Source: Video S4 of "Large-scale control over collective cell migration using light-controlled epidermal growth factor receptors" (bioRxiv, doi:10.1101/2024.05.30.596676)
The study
The authors use a light-controlled EGF receptor (OptoEGFR), which clusters and signals under blue light, to test how switching on this receptor in chosen areas affects cells in cultured epithelial sheets.

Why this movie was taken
It scales the light stimulus up to millimetres. Human RPE-1 cells expressing OptoEGFR were grown as confined circular tissues 6 mm across, in serum-free medium. Three tissues are shown side by side: no illumination (left), a 100 µm radius light spot (middle) and a 500 µm radius light spot (right). The 450 nm light was projected through a photomask onto the tissue centre, by default 5 s every minute; the spot is not drawn on the images. Grey shows FusionRed, part of the membrane-targeted OptoEGFR, marking its expression and location. 10x objective; images were taken every 10 min. Clocks show hh:mm after stimulation, starting at 00:00; in the last frame they read 35:40 (left and right) but 21:50 (middle), for a reason not stated. Scale bar 1 mm.

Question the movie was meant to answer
What do cells inside and outside a central illuminated area do over time, and does this depend on the size of the area?

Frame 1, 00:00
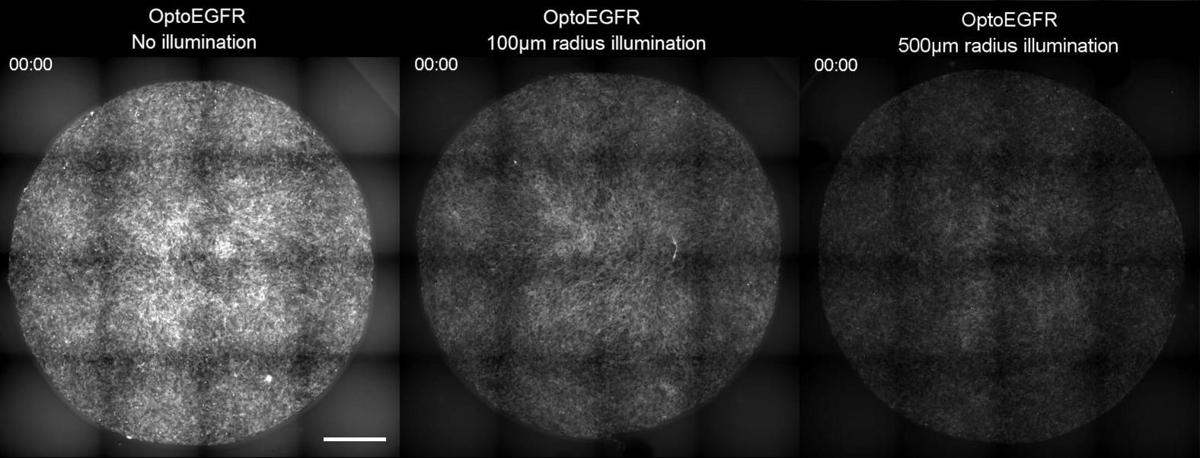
Each disc is a confluent sheet of RPE-1 cells, thousands of epithelial cells held in a 6 mm circle and coupled by adhesion to each other and to the substrate. EGFR normally pairs up when it binds ligand, which activates its kinase and drives ERK, PI3K and Rac signalling, and with them protrusion, motility and growth. OptoEGFR replaces the ligand with blue light, which clusters the receptor, and serum-free medium should keep background growth-factor signalling low. Only central cells will be activated: the small spot covers about 1/900 of the tissue and the large one about 1/36. Any response beyond the spot would therefore have to be passed on, perhaps by pulling through cell contacts or by released ligand, as in ERK waves in other epithelia.

At time zero the tissues look unstimulated and intact. The cells fill each circle to a smooth boundary, with no gap or crowded centre, and their fine elongated texture forms patches of local alignment, clearest in the middle tissue, without a radial pattern around the future spots. FusionRed shows receptor-expressing cells throughout all three sheets. It is brightest in the unlit control, which may reflect expression or display scaling, and the dark grid is tile shading rather than thinner tissue.

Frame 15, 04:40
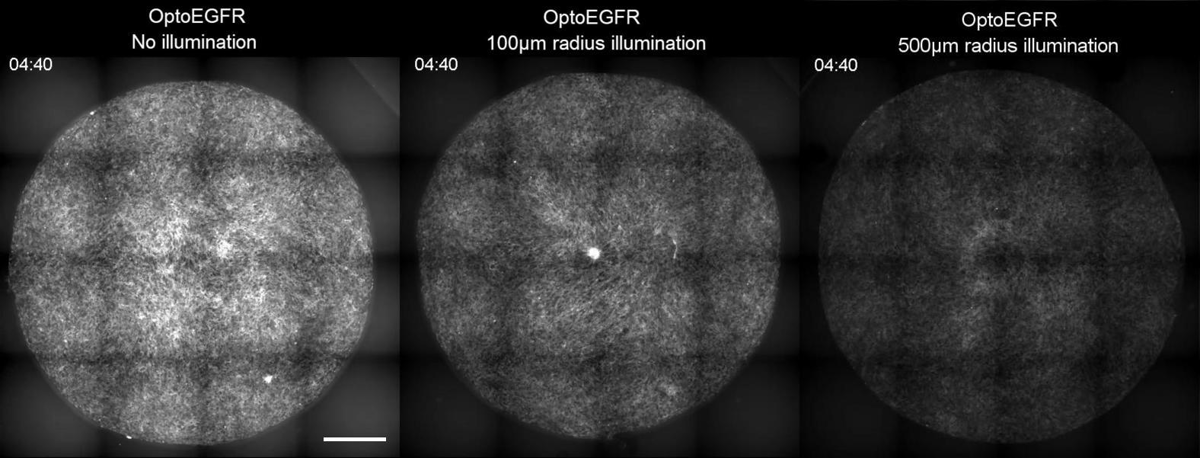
Cells have begun to stream into the light, in a pattern that depends on spot size. In the small-spot tissue, a few bright clumps appear at the centre by 01:40 and merge by 04:40 into one dense mass about 200 µm across, roughly the lit area. Tissue immediately around it already dims, as expected if it supplies the cells. In the large-spot tissue, a faint partial ring appears between 03:00 and 04:00, near 475 µm from the centre; its interior looks darker mainly because a tile seam crosses it. The control forms no new focus.

Receptor clustering or photoactivation of FusionRed alone should brighten the whole large spot, so the ring favours cells crowding at the light boundary. The tissue texture moves to match: unlit cells 100–200 µm outside the edge drift inward at about 7 µm per hour in the first hour and about 13 by 04:00, while lit cells near the centre barely move. Signalling differs between neighbours only at that edge, so it probably gives the direction, whether unlit cells are pulled in or crawl in. Single paths are not resolved. No gap is seen around either spot and the outer margins barely move, so the sheets remain continuous.

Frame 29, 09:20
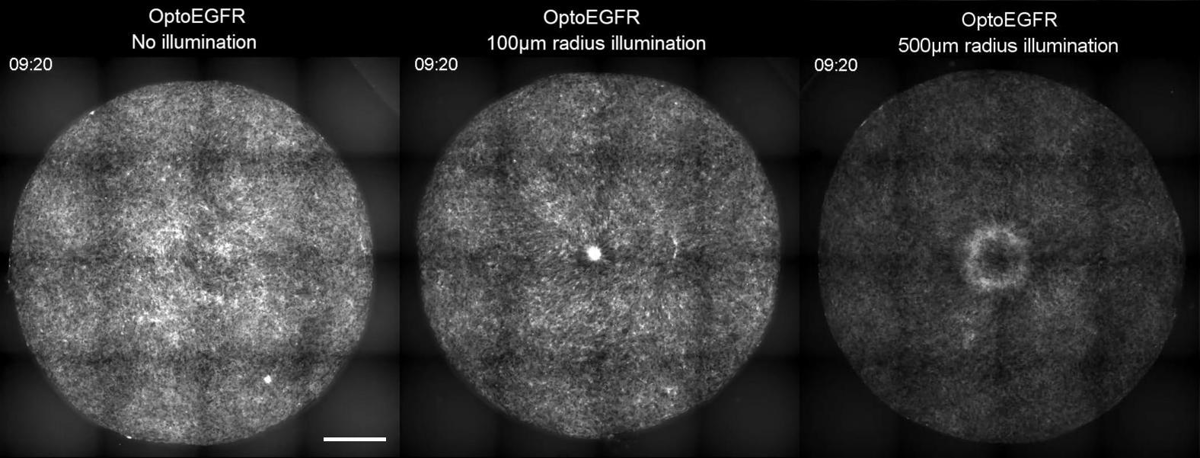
Cells keep streaming across the edge of the large spot. The earlier arc closes into a ring on all sides by about 06:40, then brightens and broadens, its crest shifting from about 475 to 420 µm from the tissue centre, just inside the expected light edge. Unlit cells just outside move in at roughly 15–19 µm per hour, lit cells halfway to the centre at about 7, and central ones at only 1–4, so arrivals pile up behind slower cells. Cells deeper inside are lit on all sides and probably lack a directional cue. They are not left out, however: the core, kept dim by a tile seam, has gained at least a fifth relative to distant tissue.

The supply side shows as well. Unlit cells beyond the ring begin to align radially, and their FusionRed falls by a quarter to a third relative to distant tissue, so they are probably stretching and thinning. FusionRed also rises by about half in distant unlit tissue of both illuminated dishes, but not in the control, so brightness is not purely cell density; expression or display could contribute.

In the small-spot tissue, the central mass enlarges only slightly while its dark halo deepens, so its saturated signal may hide continued gathering. The control forms no comparable focus, and all outer margins hold.

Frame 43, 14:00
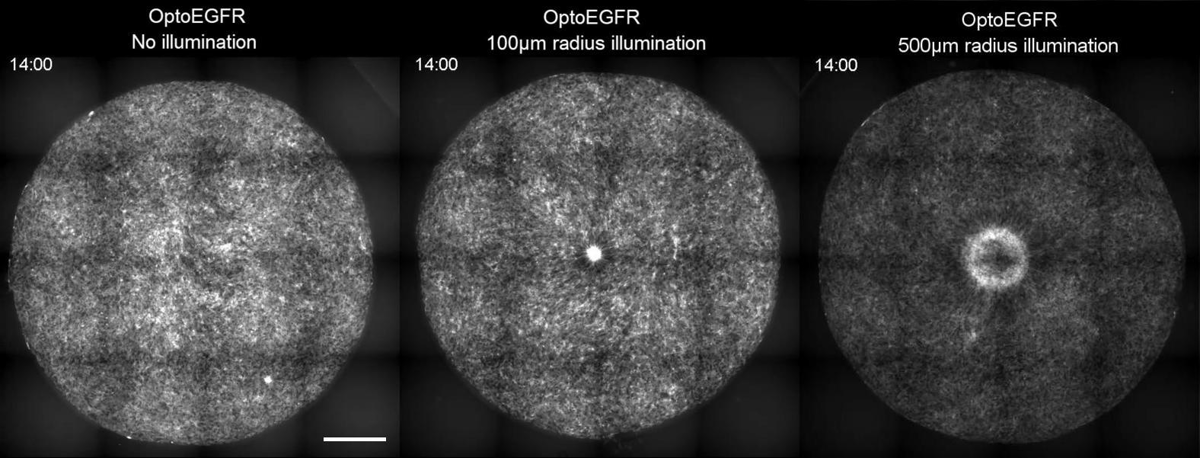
Unlit cells around the large spot now show clearly how they are drawn in: they elongate and point at the ring like spokes, over a few hundred micrometres beyond the light edge, and this zone has thinned to about 60–65% of the FusionRed of distant tissue. Meanwhile the ring brightens steadily, and its outer edge sharpens but stays near 500 µm. Cells at and beyond that edge have kept moving inward at about 15–18 µm per hour for many hours, well over 100 µm in all, without carrying the edge with them. Contraction of the lit cells as a block should have pulled the edge inward, and growth driven by EGFR should raise density throughout the spot, so continued influx across the light boundary fits best. The bright band thickens inward and the interior, though still dimmer, is also gaining, as cells probably pack behind earlier arrivals. The spokes suggest traction passed through cell contacts, although a released guidance signal could also align cells.

The saturated small-spot mass barely changes, yet cells just outside it still creep inward at a few micrometres per hour and its halo darkens to about half of distant tissue, so gathering probably continues unseen. The control reshuffles its local texture without a focus, and all outer margins hold.

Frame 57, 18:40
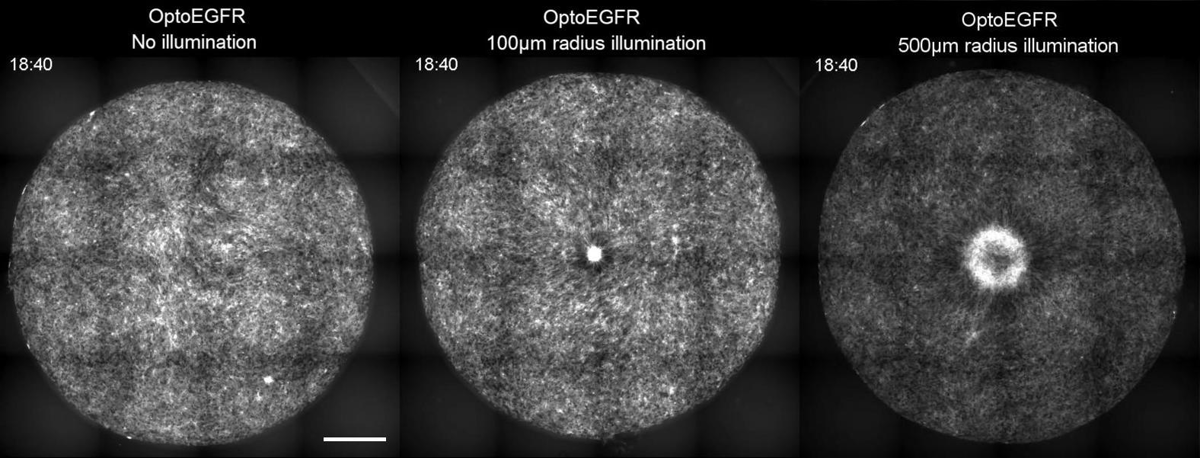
Unlit tissue is now visibly paying for the cells that crowd into the light. Around the large spot, the radially aligned zone deepens into a darker belt on most sides, strongest out to roughly 400–500 µm past the light edge, with a shallower deficit beyond. Its FusionRed has not fallen outright: it has risen only about 1.2-fold since the start while distant unlit tissue has about doubled, leaving the belt at 50–60% of distant tissue. Cells cross the boundary at roughly 13 µm per hour; sustained since the start, such inflow alone would about double the number inside, much of the roughly 2.6-fold relative gain. Cells changing place therefore explains most of the pattern, with room left for division or higher expression. A bright patch of cells farther out creeps inward by only about 40 µm while drawing into a streak pointing at the ring, suggesting that these cells stretch or orient before travelling far.

The ring's outer edge remains near 500 µm as the bright band thickens and the central dim area shrinks and brightens.

The small-spot mass hardly grows, but its halo now surrounds most of it and keeps deepening. Both outer margins hold: the cost is probably borne by nearby cells spreading thinner, with no visible tear. The control forms neither focus nor halo.

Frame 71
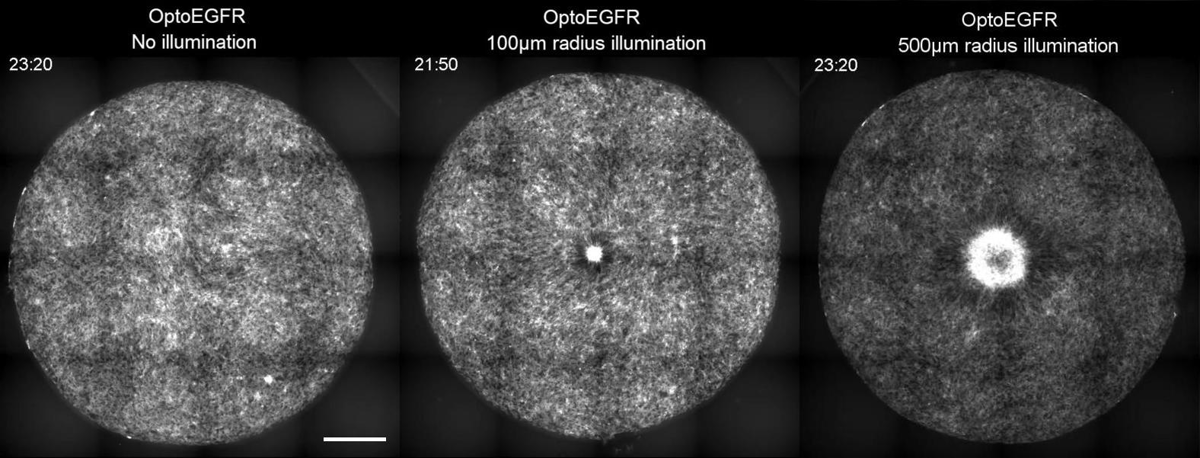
The large lit area is still recruiting and holding cells almost a day into stimulation. Unlit cells in the belt keep moving inward at about 13–14 µm per hour, and the bright band thickens until only a small, grainy core about 300–400 µm wide stays dim, with that core brightening too. The limit of the bright band has closed in faster, at roughly 25 µm per hour, than the 3–5 µm per hour at which cells inside the lit area move. The core is therefore probably filling by density building up throughout, under slow convergence from all sides, rather than by a front of cells crawling to the centre; saturation and sheet-wide brightening also hurry that limit along.

The outer edge remains near the light boundary. A cell stepping out would lose receptor activation, so the boundary probably traps arrivals. Ligand-activated EGFR is often internalised and degraded; continued gain suggests that pulsed light still sustains enough signalling, or that packed cells simply stay.

Outside, the spoke-like cells and thinned belt now surround nearly the whole ring. The belt has evened out and darkened more than it has spread, so nearby tissue still supplies most cells.

The small-spot tissue changes little up to 21:50, where its clock and image stop, so it cannot be compared after that. The control forms no focus.

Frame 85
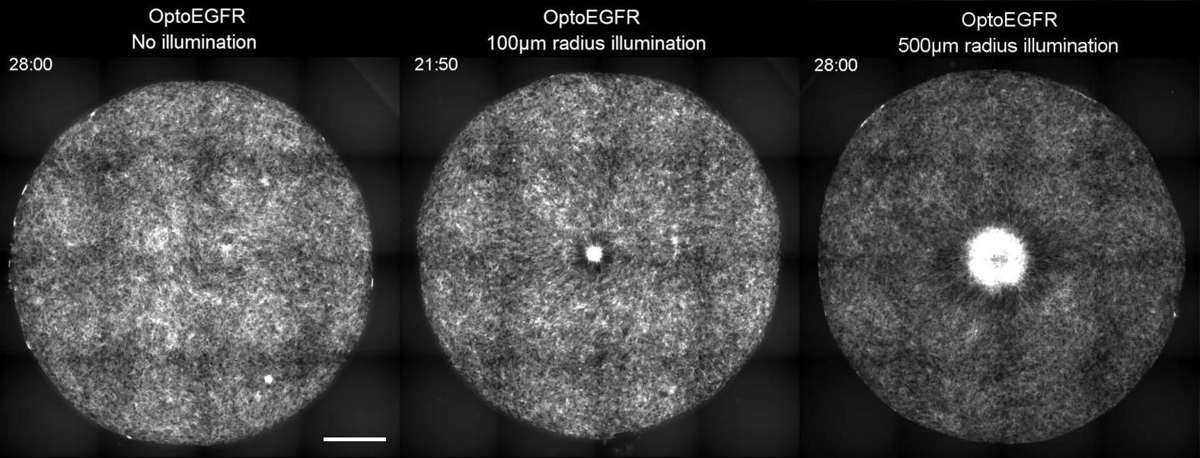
Recruitment from the edge has nearly turned the large-spot ring into a solid disc. The bright band keeps closing inward, leaving only a broken, grainy remnant of dim core roughly 200–300 µm across, while the outer edge still holds near the light boundary. A wider spot has more area to fill for each stretch of edge through which cells enter, which can explain why this takes a day when the small spot gathered its mass within hours. The two densities cannot be compared, because saturation and different display levels hide them, and over a day EGFR-driven division or piling into layers could also help fill the core.

Outside, unlit cells still move inward at roughly 9–13 µm per hour just beyond the disc, so influx has slowed but not stopped. The thinned belt is somewhat broader and more even, and radial alignment, earlier clear only within about 1 mm of the tissue centre, now reaches about 1.3 mm. Pull or guidance is thus still acting on unlit tissue and reaching farther out. The bright streak has crept inward by less than 100 µm since 09:20, so large displacement remains mostly local. The control still forms no focus; the small-spot panel is frozen.

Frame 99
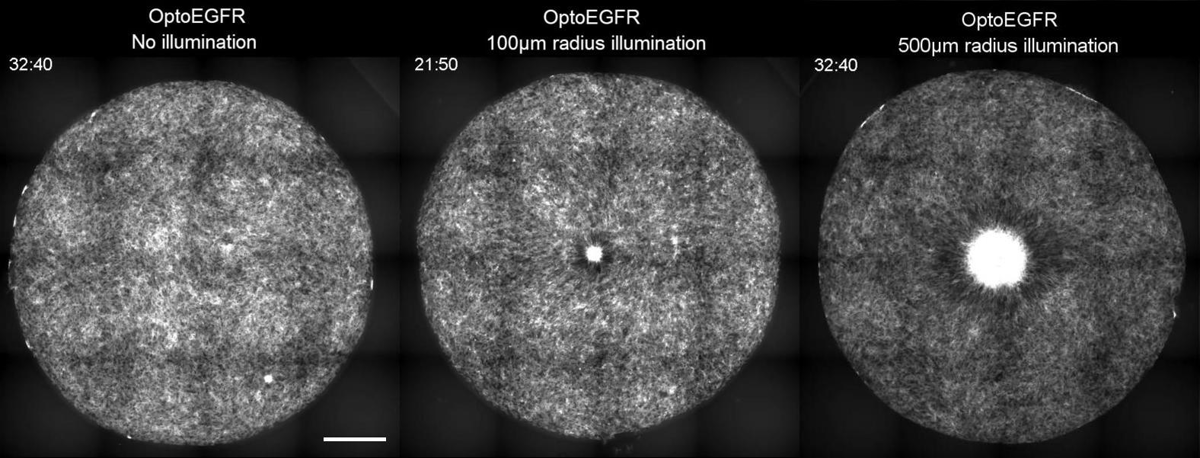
Recruited cells have now filled the large lit area: its last dim core breaks into pale grains by about 30:00 and has essentially vanished by 32:40, leaving one dense disc about 1 mm across. The final grains brighten partly in place, so core cells are probably being squeezed from all sides, with division or layering possibly contributing. Saturation and display level make the time of filling rough, since the same crowding would look complete earlier or later on another scale.

Filling has not relaxed the surroundings. Unlit cells remain radially aligned and still move inward at about 10–12 µm per hour within a few hundred micrometres of the disc, so a full-looking disc does not stop recruitment. The thinned belt is slightly deeper and more distinct, at 40–50% of the FusionRed of distant tissue, and bright strands fringe the disc where cells are probably entering or stretching across the light boundary. That edge still holds, so the illuminated area continues to set the size of the aggregate. Further gain inside cannot be read. The control forms no comparable focus or belt, and the small-spot panel remains frozen.

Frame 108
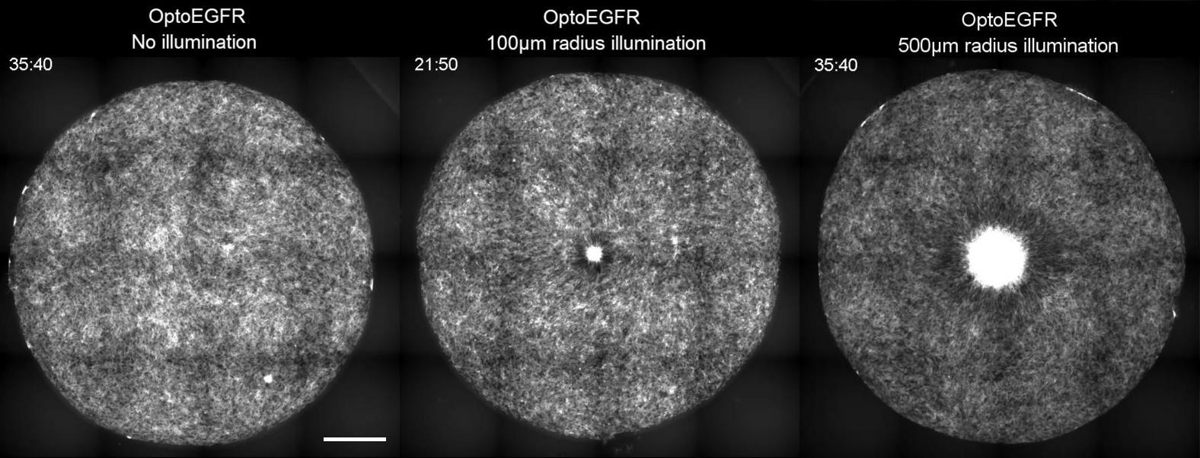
The filled aggregate holds its shape while nearby unlit cells keep moving toward it. The last faint trace of the core disappears by about 33:40, and the dense disc stays about 1 mm across, its fringed edge still near the light boundary. The radially aligned belt persists without obvious widening or recoil, and its cells still drift inward at about 12 µm per hour. Pull or guidance is therefore still active rather than merely remembered in the tissue's arrangement, and cells probably continue to crowd or stack inside the disc where saturated FusionRed cannot show it.

Across the movie, the spot's size sets the aggregate's size and how it forms: cells converge quickly into one mass in the small spot, but fill the large one from its edge inward. Unlit neighbours move in, align and thin from the first hours, while the outer margins hold. The unlit control forms no focus and shows no inward drift, but alone it cannot exclude effects of light itself, and tracking cells would be needed to separate migration from division inside the disc. The small-spot panel remains frozen.

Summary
Blue light clusters OptoEGFR and should activate its signalling only in the centre of each confluent RPE-1 sheet, so activated and resting cells become neighbours at the light boundary. In the small-spot tissue, clumps appeared by 01:40 and merged by 04:40 into a dense mass about 200 µm across. Its saturated signal then changed little until that panel stopped at 21:50, though its halo kept deepening. In the large-spot tissue, cells crowded first near the boundary, as a partial ring by about 04:00 that was closed by about 06:40. The ring thickened inward while its outer edge stayed near 500 µm, leaving a dim core that shrank by 28:00 and was filled by about 33:40. Unlit neighbours moved inward from the first hour, reaching about 15–19 µm per hour near 09:00 and still about 12 at the end. They were thinned by about 07:00 and clearly aligned radially by 14:00. Directed movement into the light, with arrivals packing inward, fits best and could by itself about double the number of cells inside by 18:40; division, layering or higher expression may add to it. Outer margins held, and the unlit control formed no focus.

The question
Cells accumulate inside the illuminated area, while unlit neighbours move toward it, orient and thin out. Size matters: the small spot gathers one mass within hours (04:40), whereas the large one forms an edge ring (09:20, 18:40) that fills inward over more than a day (28:00, 35:40). Each aggregate roughly matches its spot.

The movie answers the tissue-scale question clearly, but the mechanism only partly. It shows one tissue per condition, does not resolve single cells, has saturated aggregates and stops the small-spot panel early. FusionRed also rises severalfold in distant unlit tissue of the large-spot dish, so only differences from that tissue report crowding. The control alone cannot exclude effects of light itself. A companion movie from the study (Video S7) helps: illuminated tissue given the EGFR inhibitor gefitinib or the PI3K inhibitor PI-103 gathers no mass, so the response needs receptor kinase activity and probably PI3K rather than light alone.

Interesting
1. Accumulation starts at the boundary while the core lags, and central cells hardly move at first. Cells may respond to a difference in EGFR activity between neighbours rather than to activity itself. Moderately sure; track nuclei under sharp-edged, graded and annular light patterns.

2. Unlit cells move inward from several hundred micrometres beyond the large spot within hours, and around both spots a shallow deficit of signal spreads beyond 1 mm from the centre. Traction through cell contacts, or released ligand, could carry the response outward. In Video S7 a mass still gathers with TAPI-1, which blocks ligand shedding, or with a blebbistatin, which inhibits myosin, so neither appears essential for gathering, though neither test shows what sets the reach. Sure of the movement, unsure of the cause; map flow and traction around the spot under these drugs, and weaken adherens junctions.

3. The aggregate's outer edge stays near the light boundary for over 30 hours although cells keep flowing through it. Cells that leave may lose activation and stall or return, so light may confine them; alternatively, crowding may lock them in place. Fairly sure of the pinning, unsure of the cause; switch off or shift the spot after filling and see whether the aggregate disperses, moves or stays, using a nuclear marker to count cells.

